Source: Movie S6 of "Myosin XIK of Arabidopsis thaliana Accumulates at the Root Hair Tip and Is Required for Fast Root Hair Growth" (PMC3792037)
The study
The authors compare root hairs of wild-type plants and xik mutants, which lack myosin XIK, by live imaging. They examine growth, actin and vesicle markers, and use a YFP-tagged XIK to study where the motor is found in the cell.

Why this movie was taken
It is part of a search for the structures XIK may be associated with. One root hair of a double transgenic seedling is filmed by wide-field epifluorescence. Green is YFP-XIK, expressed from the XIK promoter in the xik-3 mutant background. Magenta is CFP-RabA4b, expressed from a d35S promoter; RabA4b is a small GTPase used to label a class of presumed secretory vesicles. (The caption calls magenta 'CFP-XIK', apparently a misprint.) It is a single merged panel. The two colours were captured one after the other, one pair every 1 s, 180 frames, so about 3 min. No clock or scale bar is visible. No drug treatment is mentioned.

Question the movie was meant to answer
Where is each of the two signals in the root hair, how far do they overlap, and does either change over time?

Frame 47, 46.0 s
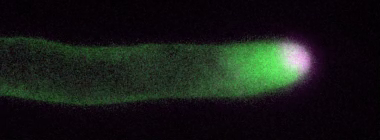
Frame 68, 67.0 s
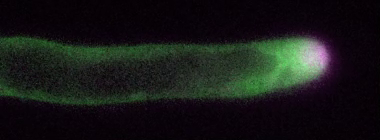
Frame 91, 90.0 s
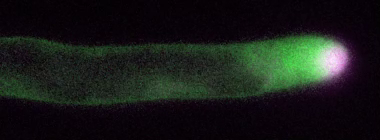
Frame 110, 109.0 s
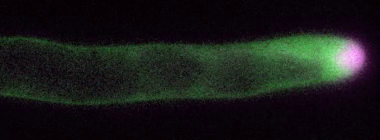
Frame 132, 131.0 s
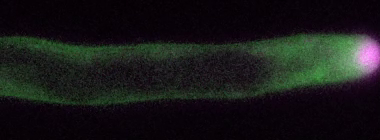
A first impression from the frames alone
Vacuole repeatedly invades to just behind the vesicle cap without a matching change in growth. Seen: a dim lobe shortens the XIK-rich plug at about 60-67 s, withdraws by 86 s and returns at 106-113 s, while the tip keeps advancing at a similar rate and the RabA4b cap stays in the dome. Known: a moving tonoplast behind the tip is normal in growing hairs, and full vacuolar entry into the apex is usually linked to growth arrest. Inference: secretion may need only the small dome region, with a barrier (perhaps fine actin) that stops the lobe. The repeated near-entries at steady growth are a natural test of how much subapical cytoplasm growth requires.

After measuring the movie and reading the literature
Dim lobe nears growing root hair tip repeatedly
In one growing root hair a dark, probably vacuolar, lobe came closer to the tip at least three times and withdrew without stopping growth, but two of those three times growth was somewhat slower, and the movie probably runs five to ten times slower than its caption says.

First, what is missing or contrary. No tonoplast or actin marker exists for this hair, so that the lobe is vacuole, and that actin holds it back, cannot be tested here. Two of the three well-measured entries coincide with slower growth, and one of two hairs measured in Movie S3 links a shorter plug with slower growth.

A tip-growing root hair keeps dense cytoplasm at its end and a large vacuole behind. The first reader saw a dim lobe move towards the tip twice while growth carried on, and asked how much cytoplasm growth needs.

The lobe is there: a dark rounded region edged by green cortical cytoplasm, in a hair that does not drift. Its front is usually 16-18 um behind the tip and comes to about 9-13 um around frame indices 21-27, 61-71 and 105-120, with another near position at the start. It is one-sided and changes side, so some of the apparent advance may be sideways movement in a wide-field image. It never reaches the RabA4b cap, about 5.5 um long, whose length does not change with it.

Growth never stops, in 3 of 3 entries. Beyond that the evidence is mixed. The first entry coincides with nearly the fastest growth; the second and third are slower, together about 8% (p=0.125); the deepest short slow-down comes with the lobe far away. After detrending there is no significant correlation or lag. The test would see a common 20% loss but is marginal at 10%. Movie S3 gives opposite signs in two hairs. So 'no matching change' holds only against large effects.

A correction matters for reuse. At the captioned 1 s the tip would grow at 10.8 um/min, whereas the paper gives 0.2-1.6 um/min for hairs of this analysis. At 10 s, which Methods allow and which makes 180 frames exactly 30 min, it is 1.1 um/min; 5 s gives 2.2. I infer that entries last about half a minute to a few minutes. The scale rests on Fig 7A, apparently the same hair.

In Movie S4, DIC shows vacuoles in a YFP-XIK hair, and LatB lets one into the apex as XIK is lost; growth stops about 5 min after. This fits actin-dependent exclusion but does not prove it. 'Secretion needs only the dome' is untested.

The paper uses this movie for independent XIK and RabA4b fluctuation. Actin-dependent vacuole membrane motion in root hairs is already known (PMC4195547). What remains is one hair's distance and growth trace: modest, and ordinary in kind.

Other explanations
1) Lobe entry does slow growth mildly (about 30%). For: 2 of 3 entries slow, pooled -8% for those two (p=0.125); S3 hair C r=+0.53, p=0.017; test is weak below 20%. Against: entry 21-27 at near-peak speed; deepest short dip at 84-90 with lobe far; S3 hair B opposite.
2) Lobe moves sideways or through focus rather than forward (about 25% as main cause). For: wide field, single plane, lobe one-sided and changing side. Against: distinct rounded leading edge that advances and then retreats relative to the tip.
3) Dim region is XIK-poor cytoplasm or nucleus, not vacuole (about 12%). For: no marker, and XIK is not a volume marker (Fig 7D). Against: sharp dark edge, S4 DIC.
4) Drift, display or codec artefact (below 2%): checks.
These overlap and need not sum to one.

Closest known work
Nearest: PMC4195547 (opened, passages): VTI13-labelled vacuole membrane moves dynamically in Arabidopsis root hairs and needs actin. Same: mobile vacuole. Different: no distance-to-apex against growth rate in the passages read.
PMC3792037 (source, opened): vacuoles enter the apex after LatB with XIK loss and growth stop; here approach is partial, reversible and undrugged.
PMC11178823 (opened, passages): nucleus-to-tip distance against growth in gels and LatB; nucleus, not vacuole.
PMC7504304 (opened, passages): growth oscillation linked to cytosolic K+; no vacuole passage found.
PMC3432474 (opened, passages): XI-K accumulates at tips of growing root hairs; no vacuole-growth measurement in the passages.
PMC8364238 (opened, passages): vacuole mentioned only as fragmented in SPI mutants.
Left as new: a frame-by-frame distance and growth trace in one undrugged hair.

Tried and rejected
A circle-fit tip tracker failed at some thresholds and was replaced by row crossings at six thresholds and a gradient edge. S3 hair C first broke at the frame edge; the redo used fewer frames (112) and clips a neighbouring hair, so its r=+0.53 is tentative, but it is kept as contrary evidence. Two statements in my first draft were wrong and are withdrawn: that all five lanes advance in the last two entries, and that a 10% dip would stand at 2.3 null SD (it is 1.7). Searches on vacuole or tonoplast and tip growth gave no direct match.

